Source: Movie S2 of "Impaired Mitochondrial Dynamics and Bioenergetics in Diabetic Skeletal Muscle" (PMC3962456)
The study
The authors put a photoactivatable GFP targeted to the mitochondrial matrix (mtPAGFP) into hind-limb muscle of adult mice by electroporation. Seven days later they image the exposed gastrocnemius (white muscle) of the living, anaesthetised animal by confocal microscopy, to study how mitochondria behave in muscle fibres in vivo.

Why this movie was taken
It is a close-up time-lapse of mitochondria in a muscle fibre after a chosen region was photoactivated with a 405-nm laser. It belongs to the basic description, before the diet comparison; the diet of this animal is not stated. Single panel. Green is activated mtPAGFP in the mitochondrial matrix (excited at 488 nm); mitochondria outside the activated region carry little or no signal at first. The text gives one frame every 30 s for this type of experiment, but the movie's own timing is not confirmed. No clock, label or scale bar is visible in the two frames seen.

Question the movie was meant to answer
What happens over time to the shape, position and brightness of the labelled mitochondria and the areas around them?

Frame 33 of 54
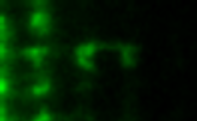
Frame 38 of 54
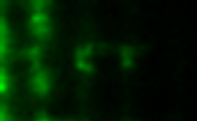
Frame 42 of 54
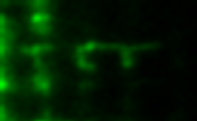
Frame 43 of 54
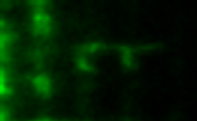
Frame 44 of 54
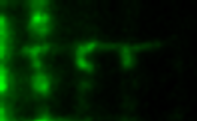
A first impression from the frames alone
Second tubule extends in steps almost to the next row, stalls, then withdraws without passing label. Seen: a spur at 33-35 lengthens by 37, steps farther at 42, holds at 43-44 about a fifth of a sarcomere short of the expected next row, and is mostly gone by 47, leaving a stub. The donor-partner tubule stays bright during most of the loss, so uniform focus change does not explain it. Inference: mitochondria may probe neighbouring rows reversibly, with fusion only in some attempts. One success and one failure in the same corridor is a useful internal contrast.

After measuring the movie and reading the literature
Mitochondrial tubule reaches out, misses, and pulls back
In one living mouse muscle fibre, a mitochondrion sends a thin tube almost to the next row of mitochondria over about five minutes, then loses it within a minute with no lasting label passed on; the source paper already describes this event.

Two needed tests cannot be run: no z-stack covers this spur, and nothing here shows microtubules or motors. The count is one event in one recording.

The first reader's observation is real. After fusion at frame 15 the partner mitochondrion grows a thin spur toward the next dim row. Its tip leaves the partner's edge at frame 35, reaches x=150 at 36, creeps to 153 by 41, jumps to 162 at 42 and reaches 166 at 45. It falls to 151 at frame 46 and 141 at 47. Spur signal is four times baseline during the hold and back to baseline afterwards.

Two details need correcting. The hold lasts four frames. The tip is a fifth of a sarcomere short only of the row's centre; at frame 45 it is at the row's blurred margin, so contact cannot be excluded.

Is the loss a withdrawal? The donor dims 15% in the same step, which counts against it. But a focus loss of equal size at frames 37-38 leaves the proximal spur at 0.80 and the middle at 1.20, whereas at 45-46 they fall to 0.59 and 0.26, and the far end to nothing. The next step takes the proximal spur to 0.31 while donor and bridge hold (1.01, 1.03). The spur never returns. It disappears from the tip inward. I put retraction at 85% and a tilting fixed tubule at 10%.

No lasting label passes to the next row: its two spots change by -0.02 and +0.62, within noise. The earlier fusion raised the partner from 9.6 to 39.9 in one frame. A transfer like that is excluded; a small one is not. The lower spot did rise by 1.16 during the hold (p=0.022, uncorrected), but a distant spot in the same row rose by 1.27.

Movie S1 cannot replicate this. It is the same recording, cropped before the spur. Another free-ended spur there vanishes as its parent dims, which looks like focus.

The source paper reports the event outright. It says that mitochondrion 2 protruded a nanotubule without fusing, which then retracted, and Figure 2A arrows it. Its Discussion says tubules fuse or retract. Reversible tubules are described elsewhere, and free-ended ones are known in fixed human muscle. What remains is tip kinetics and a bound on transfer, from one event. 'Probing' is an inference.

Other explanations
(1) Fixed tubule leaving the plane by local tilt: about 10%. For: single plane, donor dims 15% at 45-46, distal spur drifts in y (47 to 43-45). Against: matched donor dips do not remove the spur, and the second loss step happens with all neighbours steady. (2) Tubule emptied of label or pinched off: about 3%. Against: smooth loss from tip to base, no detached fragment seen. (3) Drift, bleaching or compression artefact: about 2%. Compatible with the main reading, not exclusive: contact or a brief small transfer to the next row, about 10%. For: lower spot +1.16 during the hold. Against: distant control spot rises as much and nothing lasts.

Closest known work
PMC3962456 (source, opened): the same event, in words and figure; nearest of all. PMC10215794 (review, opened): mitochondrial protrusions extend and retract rapidly on microtubules with KIF5B, and exploring surroundings is proposed as a role; general, not this muscle event. PMC7478960 (opened): thin tubules extend and retract, and subsequent fusion builds the network; mammalian cells. PMC6513570 (opened): fixed human muscle EM, 19.0% of 399 nanotunnels in mtDNA-disease biopsies free-ended; no dynamics. PMC4178183 (passages opened): argues networks are not extensive in adult fibres; no retraction found in those passages. Huang 2013 and Lavorato 2017 seen only as citations, not opened. Left as new: only tip kinetics and a bound on transfer, from one event.

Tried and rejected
Contact streak at frame 44: 1.8 SD, not significant. Lasting label gain in the next row: none found; limits +0.74 and +1.40 grey levels. Brief gain of the lower spot during the hold (+1.16, p=0.022): not specific, distant control +1.27. Movie S1 as an independent repeat: same recording. S1 spur as a second retraction: confounded by parent dimming. Return of spur label to the partner: spur lost about 7000 units over frames 45-47 while partner gained about 400, so not shown; label could have spread into the connected donor, but the donor fell too. Earlier wording that all neighbours hold steady at the loss was too strong: the donor falls 15%.

